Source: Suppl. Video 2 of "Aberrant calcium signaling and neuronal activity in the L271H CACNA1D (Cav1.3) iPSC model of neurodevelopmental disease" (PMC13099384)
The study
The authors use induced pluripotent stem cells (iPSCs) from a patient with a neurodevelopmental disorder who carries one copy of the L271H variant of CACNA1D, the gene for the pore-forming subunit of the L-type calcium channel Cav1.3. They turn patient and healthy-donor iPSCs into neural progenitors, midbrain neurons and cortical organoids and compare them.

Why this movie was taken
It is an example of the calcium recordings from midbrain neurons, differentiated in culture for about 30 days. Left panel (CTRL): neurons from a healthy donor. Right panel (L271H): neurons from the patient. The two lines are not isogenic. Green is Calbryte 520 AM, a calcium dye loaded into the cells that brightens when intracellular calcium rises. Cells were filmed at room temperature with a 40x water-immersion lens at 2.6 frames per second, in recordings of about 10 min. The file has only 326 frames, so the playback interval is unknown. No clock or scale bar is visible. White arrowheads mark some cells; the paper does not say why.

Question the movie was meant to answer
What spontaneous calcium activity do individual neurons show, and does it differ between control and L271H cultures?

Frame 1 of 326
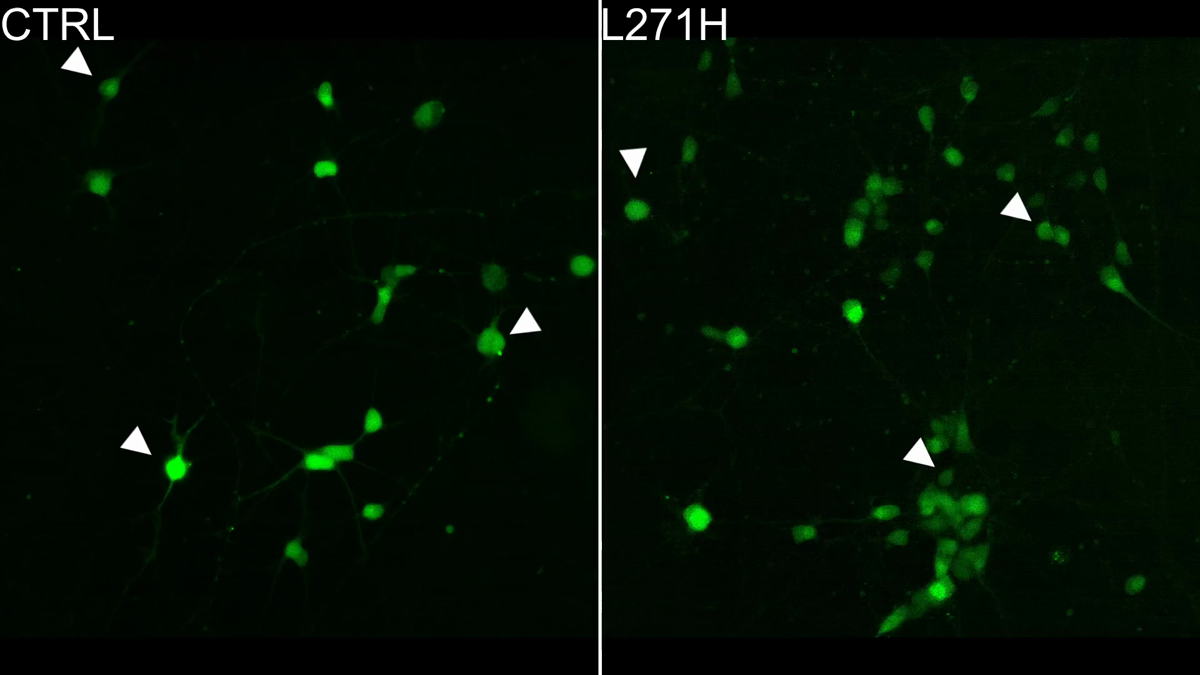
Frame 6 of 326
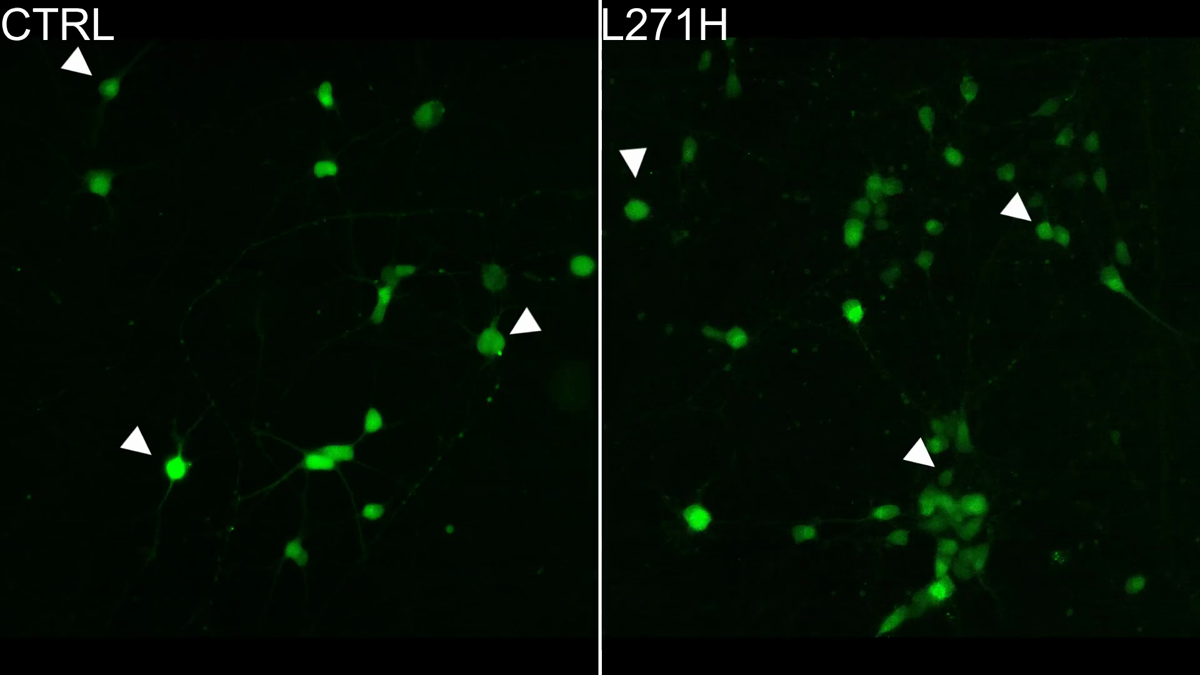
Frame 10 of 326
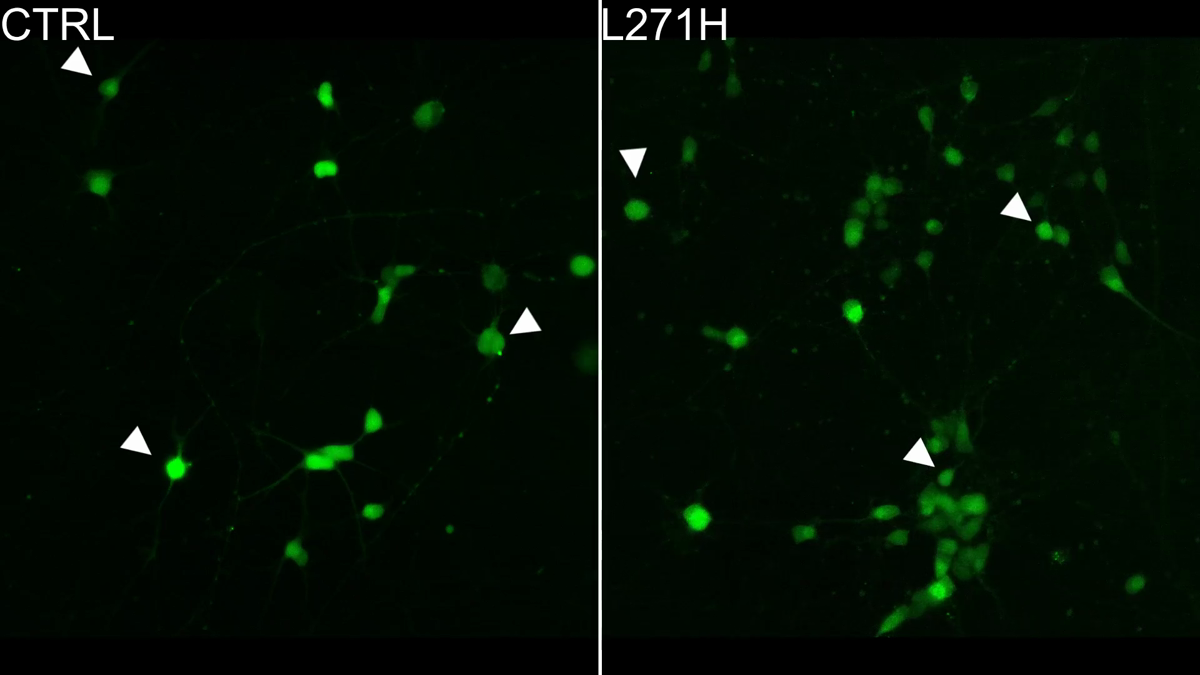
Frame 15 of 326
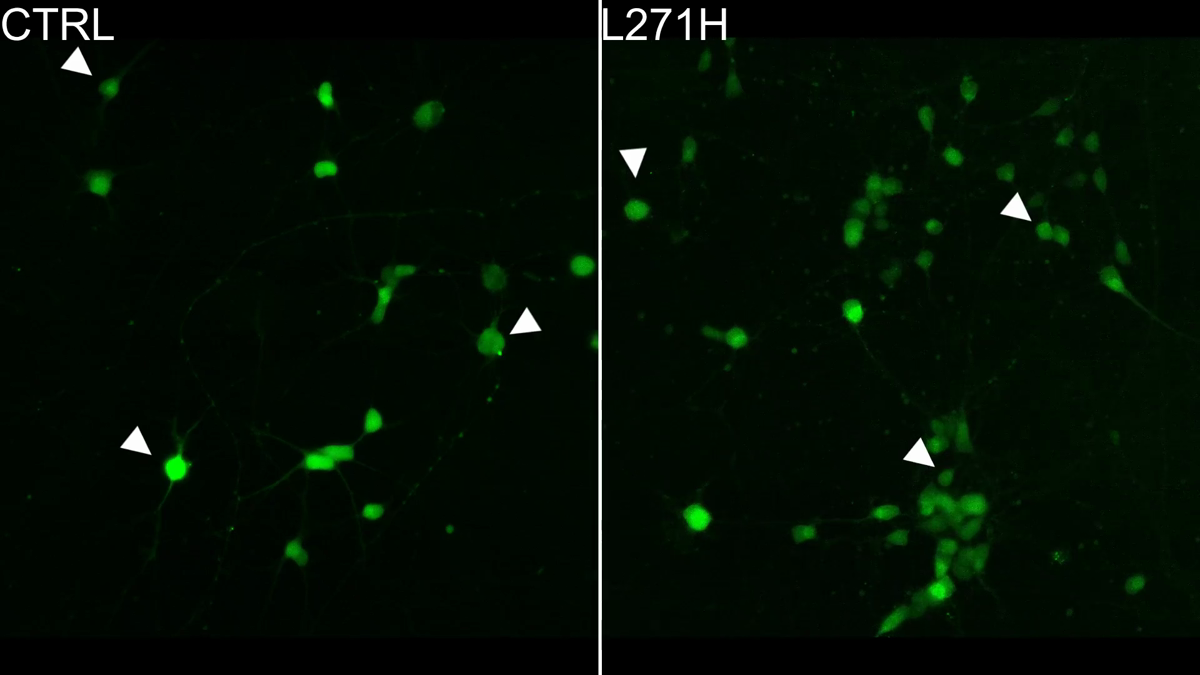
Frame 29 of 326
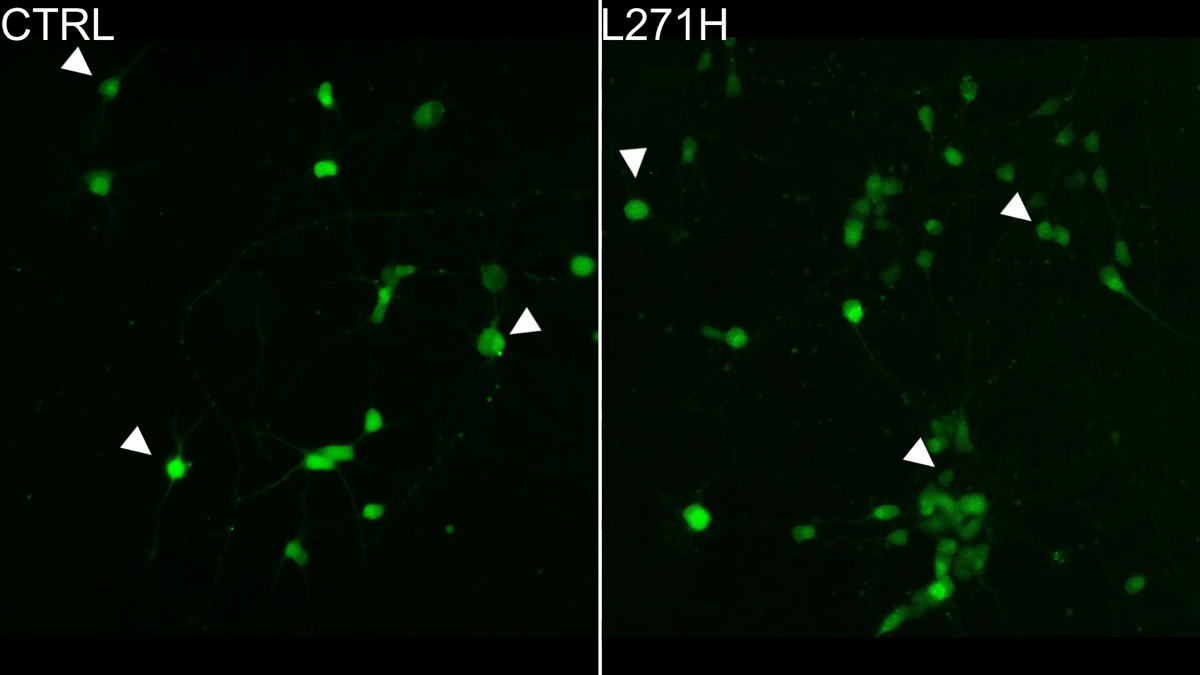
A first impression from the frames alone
Marked L271H neurons fire far less often than active control neurons, opposite to a simple gain-of-function expectation. Seen: four control cells each show some 30 or more rises, while the three marked patient neurons show four to nine clear rises each over the same frames. By the notes' single criterion, about 8 of 19 control and 9 of 49 patient cells show fast rises. Established: several other Cav1.3 disease variants shift gating toward negative voltages, which could be expected to raise excitability. Inference: chronic calcium entry could recruit calcium-activated potassium current or homeostatic down-scaling, or patient cells may be less mature or of different composition. One field per non-isogenic line cannot decide.

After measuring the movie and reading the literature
Patient neurons show fewer calcium spikes than controls
In this one pair of filmed fields, neurons carrying the L271H calcium-channel variant brighten with calcium several times less often than healthy-donor neurons, which the paper already reports as a main result with more cells and with electrode recordings.

The limits come first. This is one control field and one patient field, cells within a field are not independent, and nothing in the movie tests a cause. No second neuron movie exists to repeat it.

The first reader saw that arrowed patient neurons light up far less often than active control neurons. The contrast is there. Two regular control cells rise about every 10 frames, 32 and 31 times at a middle threshold; the three marked patient cells rise 4, 5 and 11 times. The wording is too strong: only one of the four control cells passes 30 at every threshold, one never does, and one patient cell exceeds nine events.

Among all somata, 6 of 15 control cells are busier than the busiest of 42 patient cells at threshold 0.10, and 3 of 15 at 0.20. Unmarked cells alone still differ at three of four thresholds (p = 0.04, 0.007, 0.04), but not at the strictest (p = 0.28). Restricted to active cells, the difference keeps its direction but loses significance at the two stricter thresholds (p = 0.12, 0.08). Sparse patient cells are as slow as crowded ones, though only nine could be compared. Full-sized control events added to quiet patient cells are recovered; half-sized ones are partly lost.

The paper decides more. It reports 0.55 against 1.7 calcium spikes per minute in 68 patient and 63 control spiking cells, with similar shares of spiking cells, and plots this in Fig. 2E. Patch recordings show a resting potential about 13 mV more positive, slower tonic firing and earlier depolarisation block. Burst-firing cells show no clear difference. In progenitors the direction is opposite.

Why would an over-active channel quieten neurons? The authors propose window current, steady depolarisation and sodium-channel inactivation. This fits better than the first reader's calcium-activated potassium current, which should hyperpolarise, as in slow-firing A749G mouse chromaffin cells. It remains a hypothesis: no blocker, no rescue, no isogenic line. Patient and control neurons also separate in their transcriptomes, so donor or composition effects stay open.

A small lead, longer patient events, did not hold up (p = 0.18).

Verdict: a true but threshold-dependent observation here, and a headline result of the source paper. It is not new.

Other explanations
1. Donor, maturation or composition difference unrelated to the variant. For: one patient, not isogenic; patient field denser (42 v 15 somata); control and patient neurons separate in the transcriptome PCA, and matrix or contractile genes (POSTN, COL3A1, ACTA2) are lower in patient neurons (Fig. 4A, C). Against: several clones and control lines used for a set of experiments; TH, FOXA2, LMX1B similar, EN1 somewhat lower. About 0.35.
2. Local crowding in this field. Against: sparse patient cells are also slow and density does not predict rate. For: only 9 sparse patient cells, p = 0.05 to 0.37. About 0.1 for the movie; does not explain the pooled data.
3. Calcium-activated K current (SK/BK), the first reader's idea. For: A749G mouse chromaffin cells fire more slowly, tentatively ascribed to SK. Against: those cells are about 7 mV hyperpolarised, L271H neurons about 13 mV depolarised. Not tested with blockers. About 0.07.
4. Homeostatic down-scaling. Untested; the authors report no ion-channel transcript change except CACNA2D1 up. About 0.1, may coexist.
5. Arrowhead choice. Unmarked cells still differ at 3 of 4 thresholds (not at 0.20, p = 0.28). Unlikely.
6. Detection or noise. Excluded for full-sized events only.
Rivals overlap, so odds need not sum to one.

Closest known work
PMC13099384 (opened): same movie, same finding, quantified; nothing is left as new in the rate difference. PMC10619503 (opened): heterozygous A749G mouse; chromaffin cells fire more slowly with hyperpolarised rest (same direction of rate, opposite of potential), medial nigral dopamine neurons fire faster (opposite), lateral ones unchanged, striatal neurons more often in depolarisation block. PMC6287693, PMC7351864, PMC4401440 (search results only, not opened): gating gain of function of disease variants.

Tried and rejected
Arrowhead choice as sole cause. Crowding as cause (weak power, 9 cells). Noise masking of full-sized events (half-sized ones are partly lost). Duplicate frames or bleaching. Longer patient events (p = 0.18). A difference in the share of active cells: depends on threshold (p = 1.0, 0.04, 0.04, 0.20) and the paper's pooled shares are alike. A first count with noise-scaled thresholds gave the same direction in the busiest cells, but at its loosest setting totals were alike (205 in 15 v 213 in 42 cells); replaced because it treats fast events as noise.

